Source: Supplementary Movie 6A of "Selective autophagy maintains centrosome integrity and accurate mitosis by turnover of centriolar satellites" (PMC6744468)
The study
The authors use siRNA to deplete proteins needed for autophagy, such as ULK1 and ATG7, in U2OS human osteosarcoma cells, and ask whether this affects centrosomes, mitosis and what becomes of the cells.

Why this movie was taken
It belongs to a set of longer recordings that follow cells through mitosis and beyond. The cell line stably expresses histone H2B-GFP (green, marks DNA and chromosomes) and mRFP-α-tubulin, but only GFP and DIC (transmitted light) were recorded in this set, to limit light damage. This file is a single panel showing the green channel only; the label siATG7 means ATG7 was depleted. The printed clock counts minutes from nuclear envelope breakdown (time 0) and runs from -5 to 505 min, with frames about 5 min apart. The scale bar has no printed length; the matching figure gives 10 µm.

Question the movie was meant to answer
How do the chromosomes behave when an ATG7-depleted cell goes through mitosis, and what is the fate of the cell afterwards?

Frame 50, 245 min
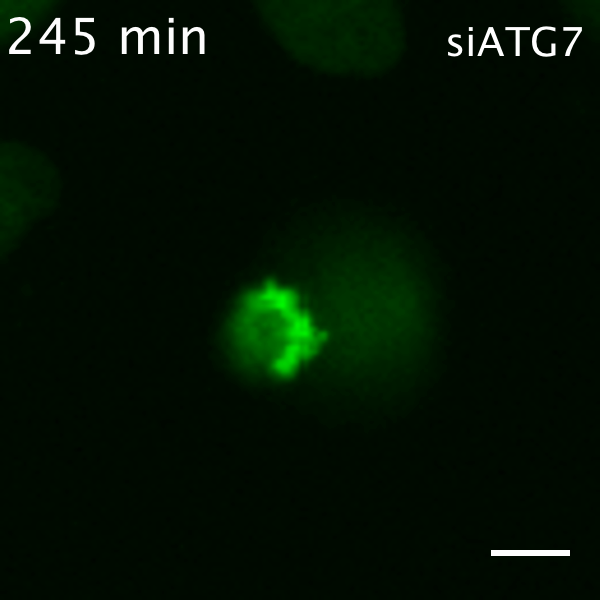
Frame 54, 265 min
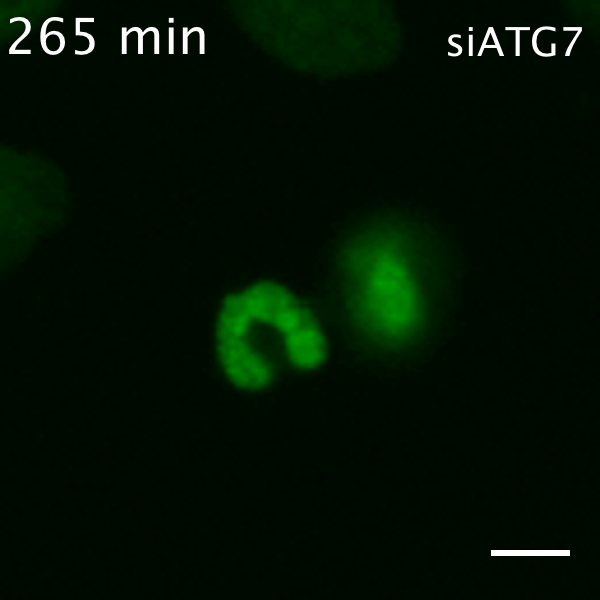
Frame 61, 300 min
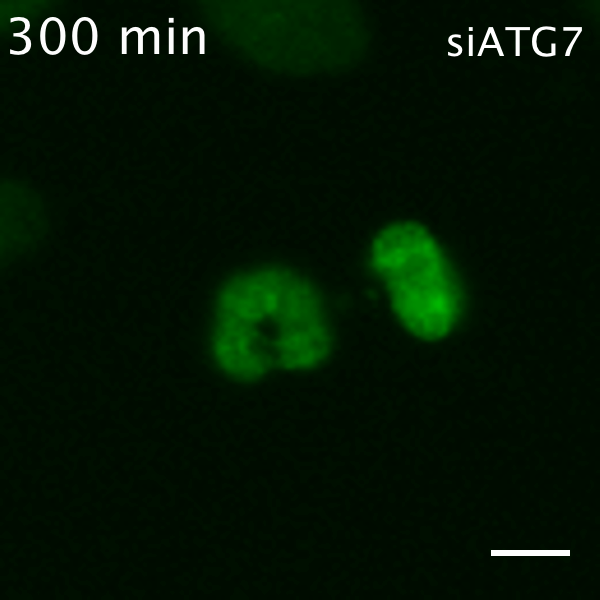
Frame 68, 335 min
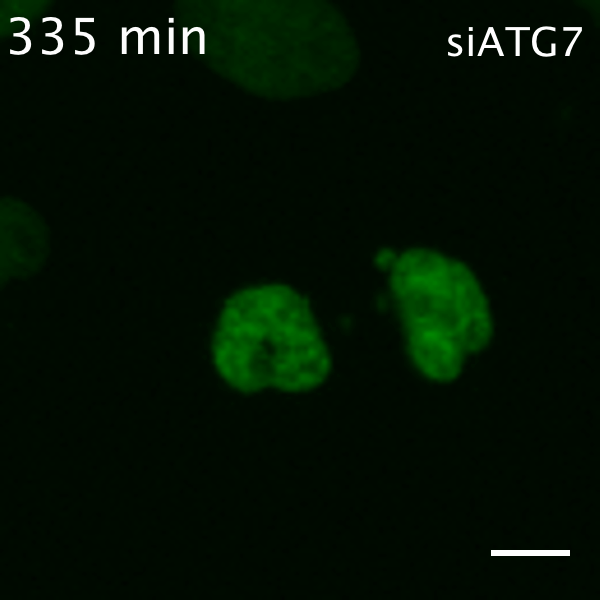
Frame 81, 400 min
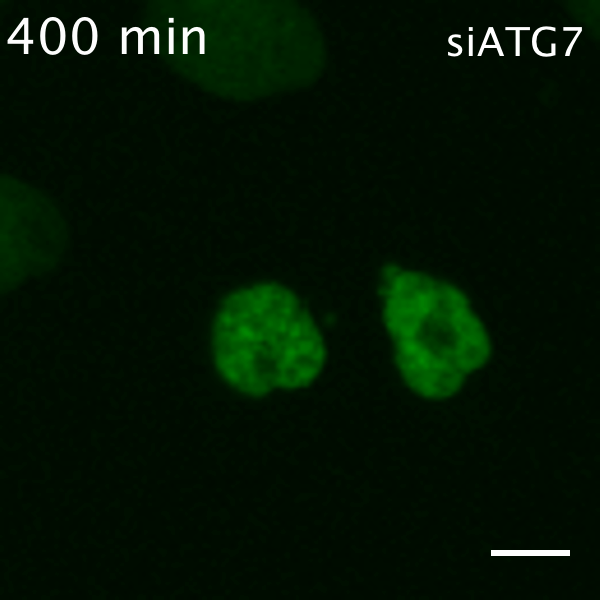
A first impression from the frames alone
Both daughters pass through ring-like nuclei, one hole closing while the other opens. Seen: the nearer set is a crescent at 245 min and an open horseshoe at 255-270 min. By 285-315 min it is a nucleus with a hole and notch, which shrink by 385-400 min. The sister first looks bent and elongated (300 min), then wraps around a dark area (360 min) and looks ring-like from 375 to 415 min. Established: chromosomes bent around a pole can reform a holed nucleus, and ring-shaped nuclei in other cells have been linked to centrosome separation defects, segregation errors and impaired lysosomal degradation. Inference: both sets may have been bent around their poles as near mirror images, the sister being seen edge-on until its cell flattened. A bulky or extra-centrosome pole in an autophagy-poor cell could leave this shape, making ring nuclei a possible tubulin-free readout. A large nucleolus in the sister, and the early notches in the control's daughters, are the main alternatives.

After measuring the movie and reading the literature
Holed daughter nuclei also form in control cells
In one ATG7-depleted cell, one of the two daughters rebuilt its nucleus as a horseshoe around a pocket that slowly closed, but the daughters of both control-siRNA cells examined also formed cupped or holed nuclei, so the shape alone is not a sign of lost autophagy.

What could not be tested comes first: the filmed ATG7-depleted cell has no tubulin, centrosome or lamina signal, there is no second dividing siATG7 cell among the movies opened, and no control was matched for its four-hour mitosis. Cause is therefore untested.

What is seen is a nucleus rebuilt on a bent plate. When a chromosome set cups round its spindle pole before the envelope seals, the new nucleus starts with a dent or hole. One of the two daughters does this clearly: crescent at 245 min, horseshoe at 255-275 min, notch later. Its pocket is almost empty of histone (0.07-0.19 of the chromatin median) and shrinks from 24 µm2 at 265 min to 8.5 at 335 and 3.8 at 355. Granules in transmitted light suggest cytoplasm early on, though the brightness difference fades from 295 min and may include halo.

The other daughter is uncertain. It is out of focus early, then bean-shaped, and its dark patch appears about 110 min after anaphase, keeps 38-47% of the chromatin signal and nearly vanishes at frame 83. It is slightly darker in transmitted light, as a nucleolus would be, yet its depth and size overlap a control daughter's slit. I cannot tell which it is.

The controls decide the matter. Both control movies show the shape. In 4A the lower daughter bends, becomes ring-like at 120-145 min and keeps a slit to the end, while its edge-on sister shows a slit later: the same apparent alternation, probably from viewing angle. In 1A both sets cup round pole tubulin at 55-60 min. This supports the reader's pole mechanism for controls and counts against ring nuclei as a readout of autophagy loss. One later notch in 1A was not tubulin-rich, so notches need not mark poles. The siULK1 cell gave lobed fragments and no clean ring; the other siATG7 cell never divided.

Only size at middle times differs: the siATG7 pocket is larger between about 25 and 90 min after anaphase, but late sizes overlap. With one cell per condition, tilt or long mitosis can explain it.

The source pictures these shapes in Figs 1b and 2a without describing them in the passages read. The nearest paper opened reports doughnut nuclei around centrosomal microtubules after TPX2 excess; Aurora A inhibition bends nuclei round NuMA-rich poles. The finding is real for one daughter, ordinary in kind, and already known.

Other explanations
(1) A bulky or fragmented centrosome from autophagy loss enlarges the pocket: about 0.15. For: centrosome fragmentation is the paper's result; the pocket is larger than the control's at about 25-90 min after anaphase. Against: no pole marker, n = 1, and controls form holes too. (2) Long mitosis (about 240 vs 95 min) or retained pole material, independent of autophagy, enlarges it: about 0.3; untested. (3) Tilt and cell-to-cell variation explain the size difference: about 0.5; untested, and with 1 cell per condition it cannot be excluded. (These three concern the excess size only.) (4) The sister's patch is a nucleolus or fold: about 0.5, cannot tell. For: late, smooth, slightly darker in transmitted light than its chromatin (120-126 vs 132-149), near-vanishing at frame 83. Against: its depth (0.38-0.47) and size (2.4-6.4 µm2) overlap the control lower daughter's slit (0.30-0.58; about 2-6 µm2 at frames 28-50); the nucleus was bent earlier; a bright halo raises the chromatin reference. (5) Focus artefact: rejected for the near daughter, likely part of the sister's apparent timing. (6) Death-related change: unlikely, the horseshoe precedes condensation (about 405-415 min) by more than two hours.

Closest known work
Nearest: PMC7072206 (opened by keyword): excess TPX2 in RPE-1 gives doughnut-shaped telophase chromatin round astral microtubules, then doughnut G1 nuclei often with the centrosome in the hole; same geometry and followed live; differs in trigger, cell line and having pole markers. PMC12669695 (opened by keyword): Aurora A inhibition keeps NuMA at poles and chromosome sets bend round it, also in U2OS; different cause. PMC10822581 (opened by keyword): toroidal nucleus as a chromosomal-instability marker in fixed U2OS/HeLa. PMC8414588 (opened by keyword): review citing Almacellas 2021 for toroidal nuclei after lysosomal dysfunction. PMC8032240 (Almacellas 2021) could not be opened, so whether it tested autophagy genes is unchecked. PMC4350100 (abstract only): YB-1 loss and lobulated nuclei. Left as new: only an untested hint that the pocket is larger for a time in one siATG7 daughter.

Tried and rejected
The first hole measurement merged touching control daughters from frame 30; repeated with a two-way split. Even so, the control upper daughter's late minima (0.08-0.33 at frames 42-50) may include the gap between nuclei; its slit rests on the picture. My first wording that the control hole is shorter-lived was wrong: the control lower slit persists to the end of the movie (3.8 µm2 at frame 50, about 140 min after anaphase), so persistence is not a difference. The 1A tubulin means separate cup from chromatin only at 55 min for both daughters; the left daughter stays enriched at 65-75 min, but its concavity then faces the bridge. Mirror-image bending of the sister is untestable (out of focus, edge-on). Transmitted light was missing in 6B at frames 62, 83 and 84. Further searches gave no closer match than those listed.

